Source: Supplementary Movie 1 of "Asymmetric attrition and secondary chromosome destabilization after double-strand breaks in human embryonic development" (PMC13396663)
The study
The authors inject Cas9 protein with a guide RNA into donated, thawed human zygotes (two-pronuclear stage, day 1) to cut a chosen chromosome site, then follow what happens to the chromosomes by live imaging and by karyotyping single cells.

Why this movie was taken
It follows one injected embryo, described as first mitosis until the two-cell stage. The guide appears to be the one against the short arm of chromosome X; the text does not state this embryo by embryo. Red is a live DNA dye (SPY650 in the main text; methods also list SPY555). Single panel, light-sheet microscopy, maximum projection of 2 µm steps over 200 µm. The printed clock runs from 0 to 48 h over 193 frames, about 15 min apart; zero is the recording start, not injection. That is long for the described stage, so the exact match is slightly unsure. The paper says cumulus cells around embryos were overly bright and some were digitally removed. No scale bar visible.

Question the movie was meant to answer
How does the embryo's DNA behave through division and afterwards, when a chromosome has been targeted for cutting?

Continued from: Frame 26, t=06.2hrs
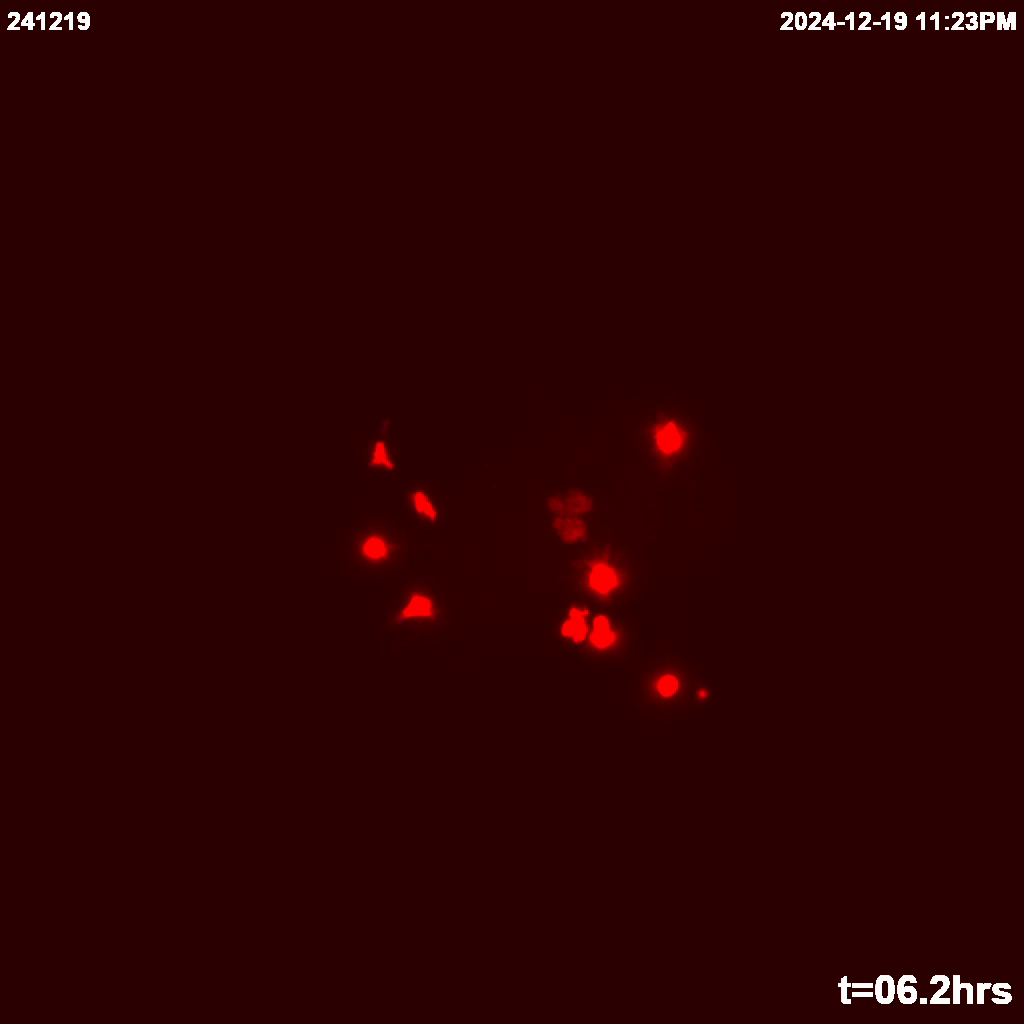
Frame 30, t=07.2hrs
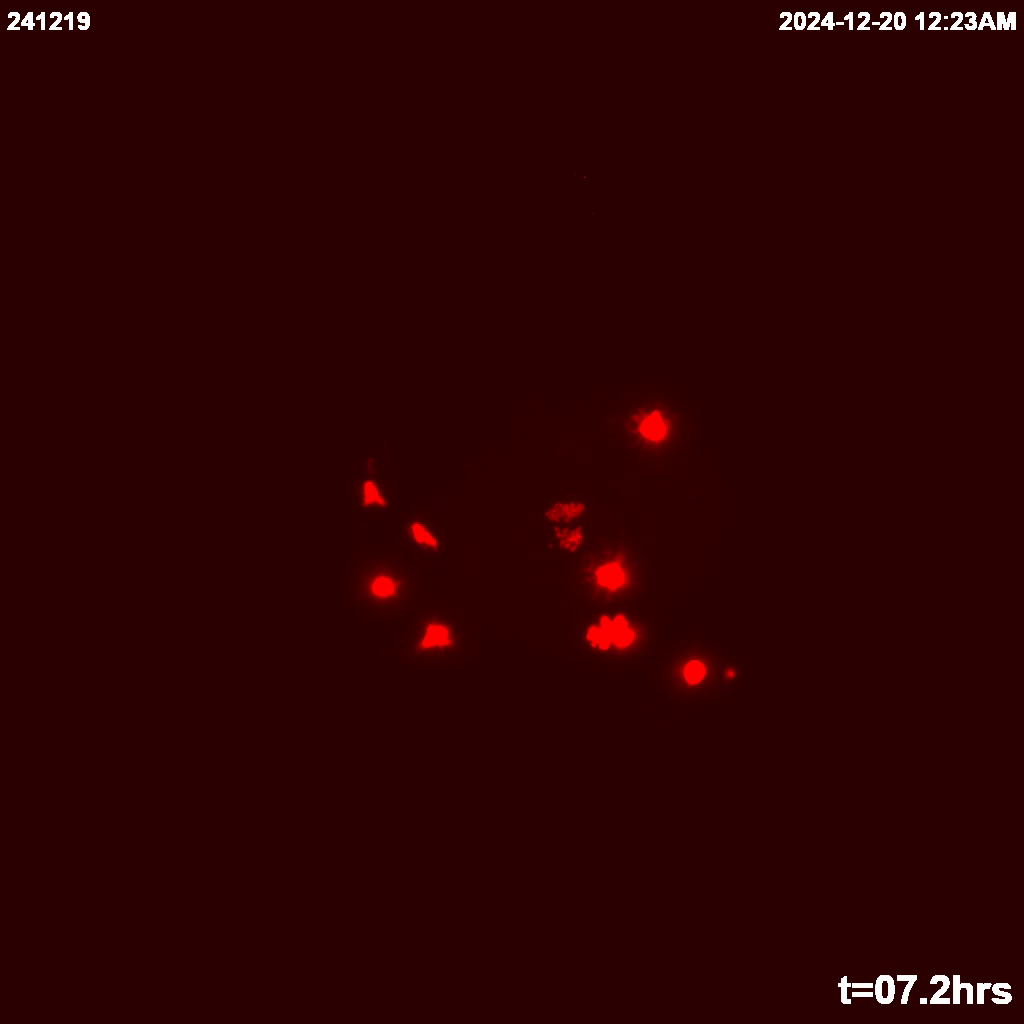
The zygote is now probably entering its first mitosis: the chromatin of both pronuclei is condensing into separate grains. The lower pronucleus looks granular first, by 6.8 to 7.0 h, and at 7.2 h both break into brighter, sharper specks with dark gaps, as expected when condensin compacts replicated chromosomes in prophase. Such a coordinated change in two adjacent bodies strongly supports two zygotic pronuclei and makes polar-body or dying cumulus DNA unlikely. The two sets stay apart, with no shared plate yet. The dye cannot show whether the nuclear envelopes have broken down.

The pronuclei barely move while the surrounding nuclei turn around them by roughly 10°, in steps. Their earlier drift has thus largely stopped, perhaps because they have reached the middle of the cell.

One tiny speck stands just outside the lower set at 7.2 h. It could be a peripheral chromosome, and one frame cannot establish a Cas9-cut fragment.

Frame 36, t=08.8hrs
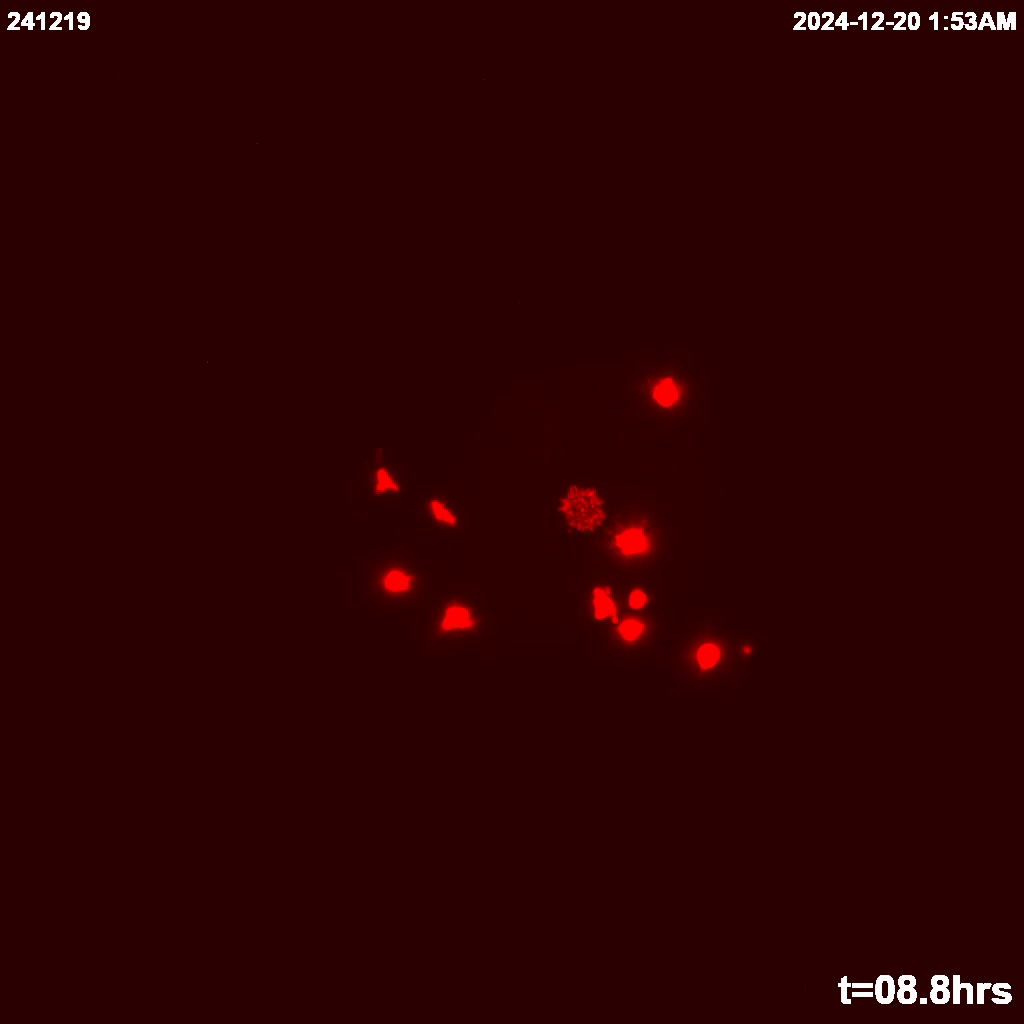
The zygote has entered mitosis: the parental chromosome sets have come together, and its spindle is probably holding them in prometaphase or metaphase. The gap between the sets closes by 7.5 h, leaving rod-like chromosomes in one group, which rounds into a disc by 7.8 h. Pronuclear envelope breakdown must therefore have occurred around this time, though the dye does not show it.

The disc then persists for about an hour, with chromosome arms projecting from its rim and a somewhat dimmer centre. This fits a plate seen nearly along the spindle axis, with arms splayed outward; a rounded prometaphase rosette would look similar. No sister sets separate. The spindle checkpoint may be waiting for all kinetochores to attach, and this is no delay: in other human zygotes breakdown to anaphase takes about 135 min (PMC9643329).

The speck seen at 7.2 h is not separate once the sets join, but at 8.8 h a tiny dot lies just outside the disc, on the same side. It could be the same DNA, hidden at the rim in between, and an acentric Cas9-cut fragment or an unaligned chromosome would both fit; one frame beside the rim cannot decide. A protruding arm at 7.8 to 8.2 h stays attached. The cumulus cluster spreads apart as the embryo turns, especially after 8.5 h.

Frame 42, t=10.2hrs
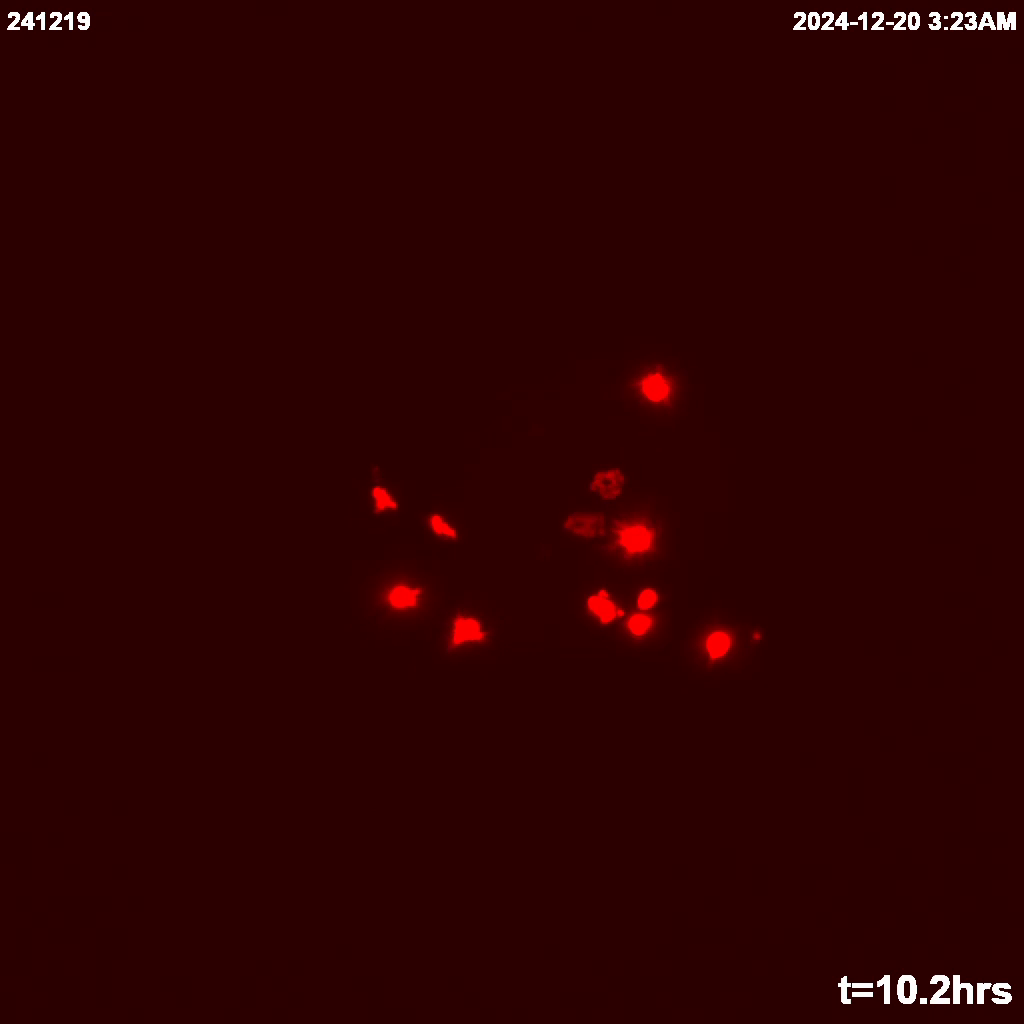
The zygote has passed into anaphase and is now in late anaphase or telophase. The plate flattens slightly by 9.5 h, then within 15 min becomes two overlapping sets, as expected when the spindle checkpoint is satisfied and separase cuts cohesin. The sets part cleanly by 10.0 h and keep moving apart, a little over 2 h after the parental chromosomes joined, the usual interval for a human first mitosis. No bridge is visible between them. The upper set closes into a ring, the lower looks flatter, and both are probably tilted views of similar rosettes, so DNA content cannot be compared. Cytokinesis cannot be judged.

One tiny DNA speck never joins the plate. It stands clear of it from 9.0 to 9.5 h, then moves outward ahead of the lower set by about half a plate's width from 9.5 to 10.0 h, while the cumulus nuclei hardly shift. Such independent movement, in step with the separating chromosomes, makes DNA lying outside the cell an unlikely explanation. An acentric fragment is a good fit, since without a centromere it cannot align but can be pushed outward by the spindle or cytoplasmic flow; an unaligned whole chromosome, probably a small one, remains possible. It fades to a faint smudge at 10.2 h, so which daughter inherits it is likely, the lower one, but not seen.

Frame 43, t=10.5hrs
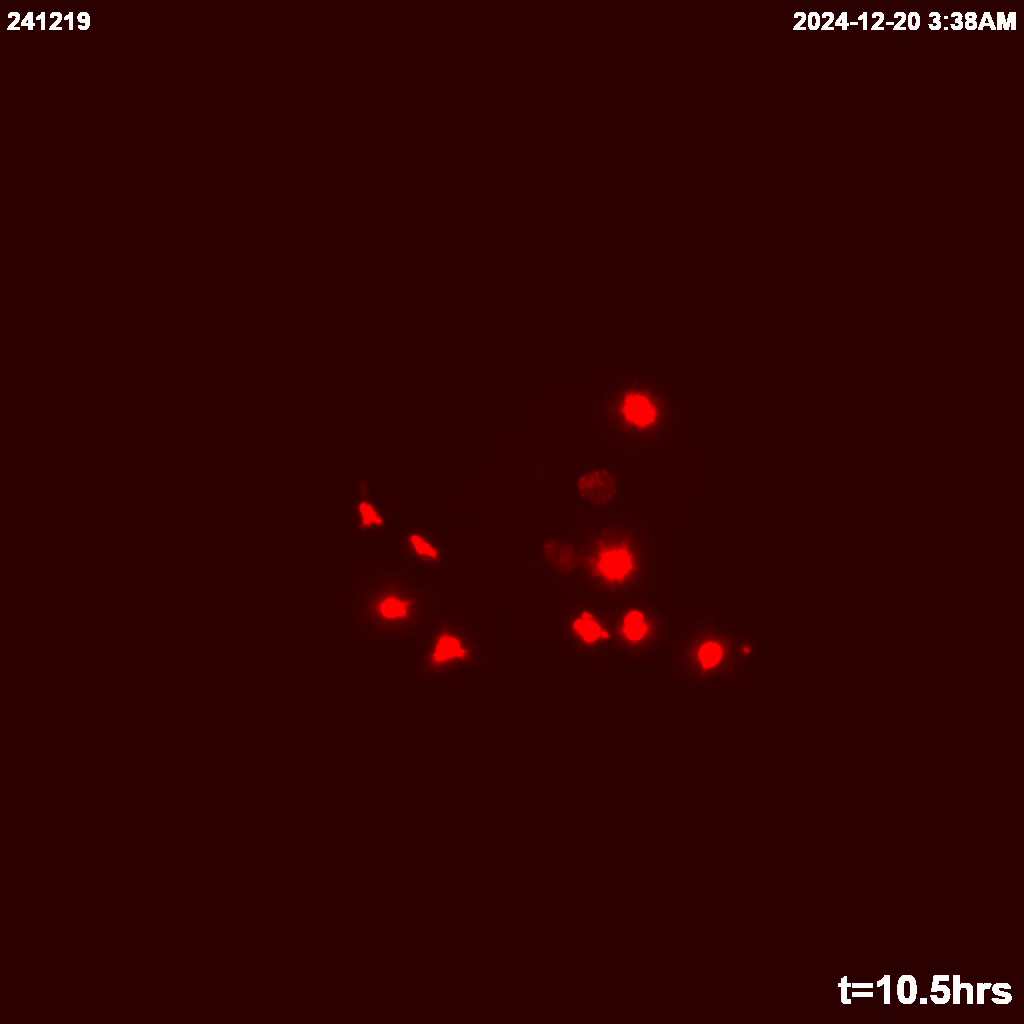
The zygote has probably moved into late telophase, and each daughter DNA set is becoming a new nucleus. Within 15 min the upper set changes from a coarse, bright ring of chromosomes to a broader, smoother and dimmer round body with fine texture, as expected when mitotic phosphorylation falls, chromosomes decondense and a nuclear envelope re-forms, although the envelope is unlabelled. The lower set also dims and spreads, but looks patchy and two-lobed. It could be assembling its nucleus unevenly or be more deeply placed; its lower signal does not establish missing DNA.

The sets now lie more than half again as far apart, beyond what the embryo's shared shift explains, fitting continued spindle elongation, with some possible contribution from tilt. No DNA bridge is visible between them, and the cleavage furrow cannot be judged.

No distinct fragment or micronucleus can be identified. The earlier speck may be too dim, hidden, or taken into the lower nucleus, so its identity remains open. The two bright nuclei that merge below are probably overlapping in projection.

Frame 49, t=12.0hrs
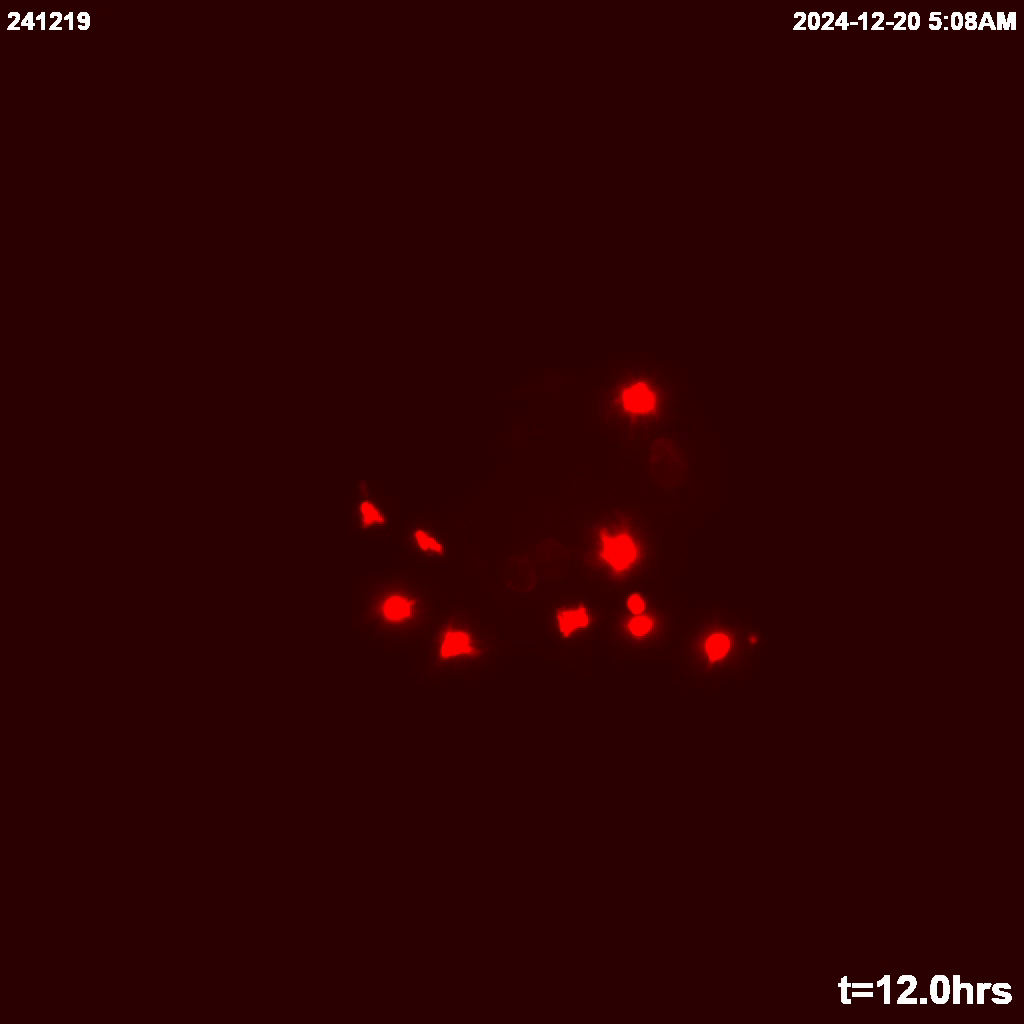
The embryo has probably finished its first mitosis, and its two daughter nuclei are settling into interphase. Their separation more than doubles by 11.0 h and then levels off, while the surrounding nuclei barely move. This fits spindle elongation followed by transport of the nuclei within the daughter cells. A two-cell embryo is likely, though no cleavage furrow or membrane is resolved. Both daughters' DNA enlarges and fades, as expected when chromatin decondenses and spreads within re-formed envelopes.

Neither daughter forms a simple round nucleus. The lower DNA is two-lobed by 10.8 h and resolves at 11.5 h into two touching, rimmed bodies of similar size, with a small extra lobe at their edge from about 11.0 to 11.5 h. The upper DNA shows a brighter, smaller compartment against a dimmer round one from 11.2 h onward. The lower daughter is therefore probably binucleate, and the upper either folded or double. Chromosome groups enclosed separately would produce this. It is not evidence of cutting: about 80% of unedited human embryos imaged this way were multinucleate at the two-cell stage, linked to unfocused spindle poles (PMC11199590). Each main body is also too large to hold only a cut X arm, roughly 1% of the genome. The small lobe could contain the anaphase speck or be part of a nucleus; it does not stay distinct.

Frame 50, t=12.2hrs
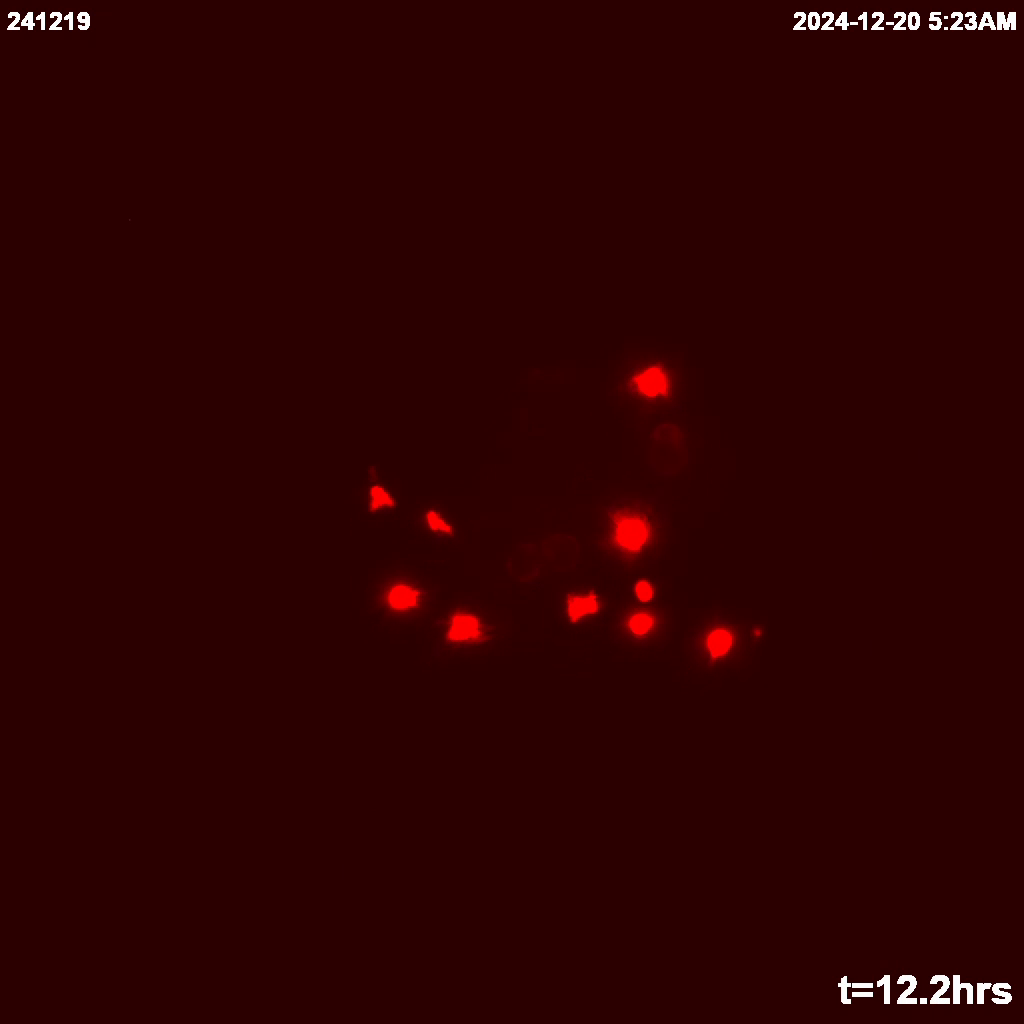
The two-cell-stage embryo is in early interphase, and its nuclei are still enlarging. Both bodies of the lower pair now look slightly wider and rounder, with faint rims around dim interiors. That fits nuclear import swelling re-formed nuclei while chromatin spreads beneath their envelopes. Each having its own nearly complete outline makes two separate nuclei in one daughter more likely than one lobed nucleus, although a thin connection could be missed.

The upper nucleus also shows a brighter compartment within its larger oval, so it may be folded or consist of two overlapping nuclei. If both daughters are double, the parental genomes could have been enclosed separately, as dual spindles can cause in other mammalian zygotes; this is speculative, since the dye cannot tell parental origin. No micronucleus is visible.

The embryo or its attached cells also lurch again. Most bright nuclei shift together, while the lowest barely move, and the paired bright bodies separate, confirming that their 10.5 h merger was probably overlap.

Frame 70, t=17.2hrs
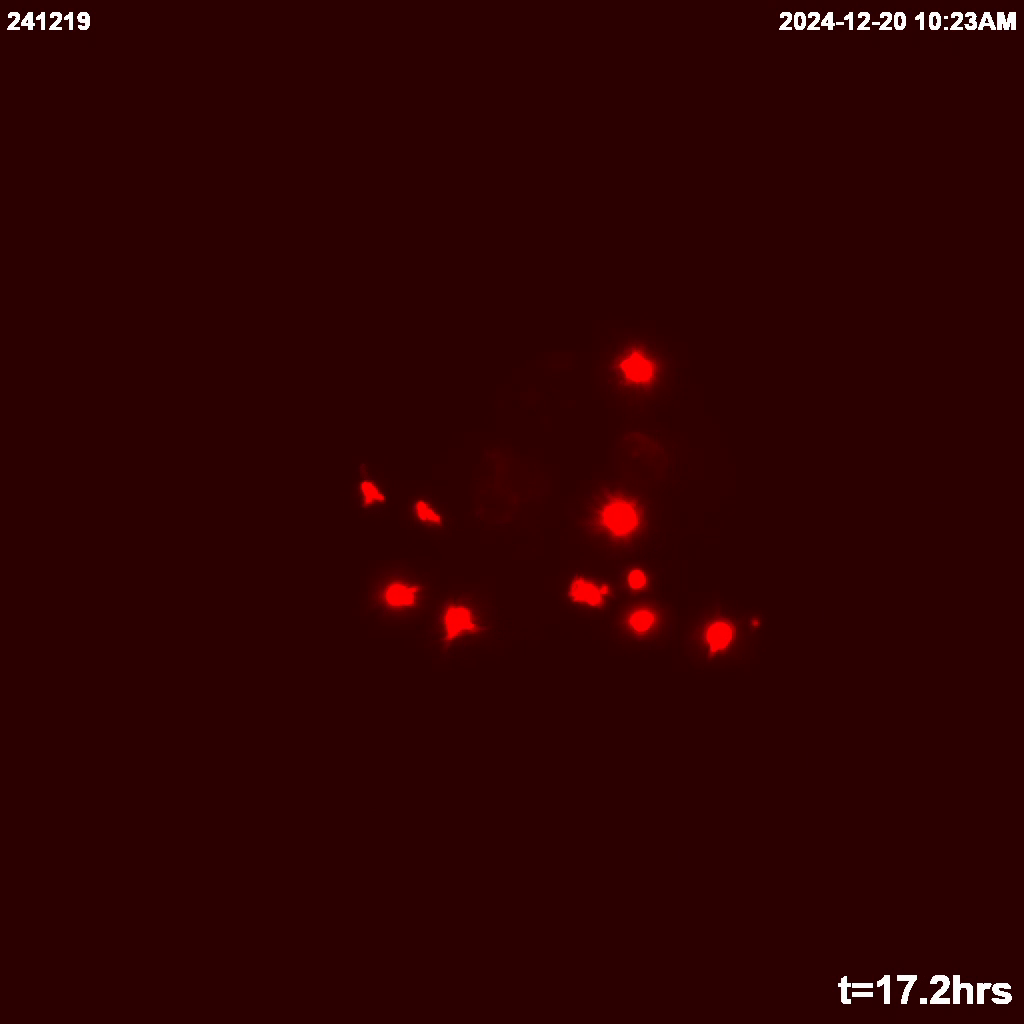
The two-cell-stage embryo remains in interphase: its nuclei show no condensation or new division over five hours, during which they would be expected to replicate their DNA. The paired nuclei keep enlarging and fading, until they look like broad, faint-rimmed bodies that touch or overlap. Continued import and chromatin decondensation would explain this, since spreading DNA through a larger volume can outweigh any replication gain, though greater depth would also dim them. The persistent two-body arrangement supports a binucleate daughter.

A small, faint DNA body comes into view at the edge of the pair from about 16.2 h and projects beyond it at 17.2 h. It is a micronucleus candidate, and it lies in the daughter toward which the anaphase speck was heading, but the speck was not followed through the intervening six hours. A nuclear bud or lobe would look similar.

The pair travels about two nuclear widths, mostly by 14.0 h, then stays put. The other daughter's nucleus and the cumulus nuclei shift much less, so whole-embryo rolling is a poor explanation; cytoskeletal positioning or the daughter cell turning inside the zona is more likely. The other nucleus goes from an oval ring to a rimmed body with a bright crescent, perhaps folding or tilting, so whether it is double remains unclear. An irregular bright nucleus that keeps a small side bud from 13.0 h is probably a fragmenting cumulus cell.

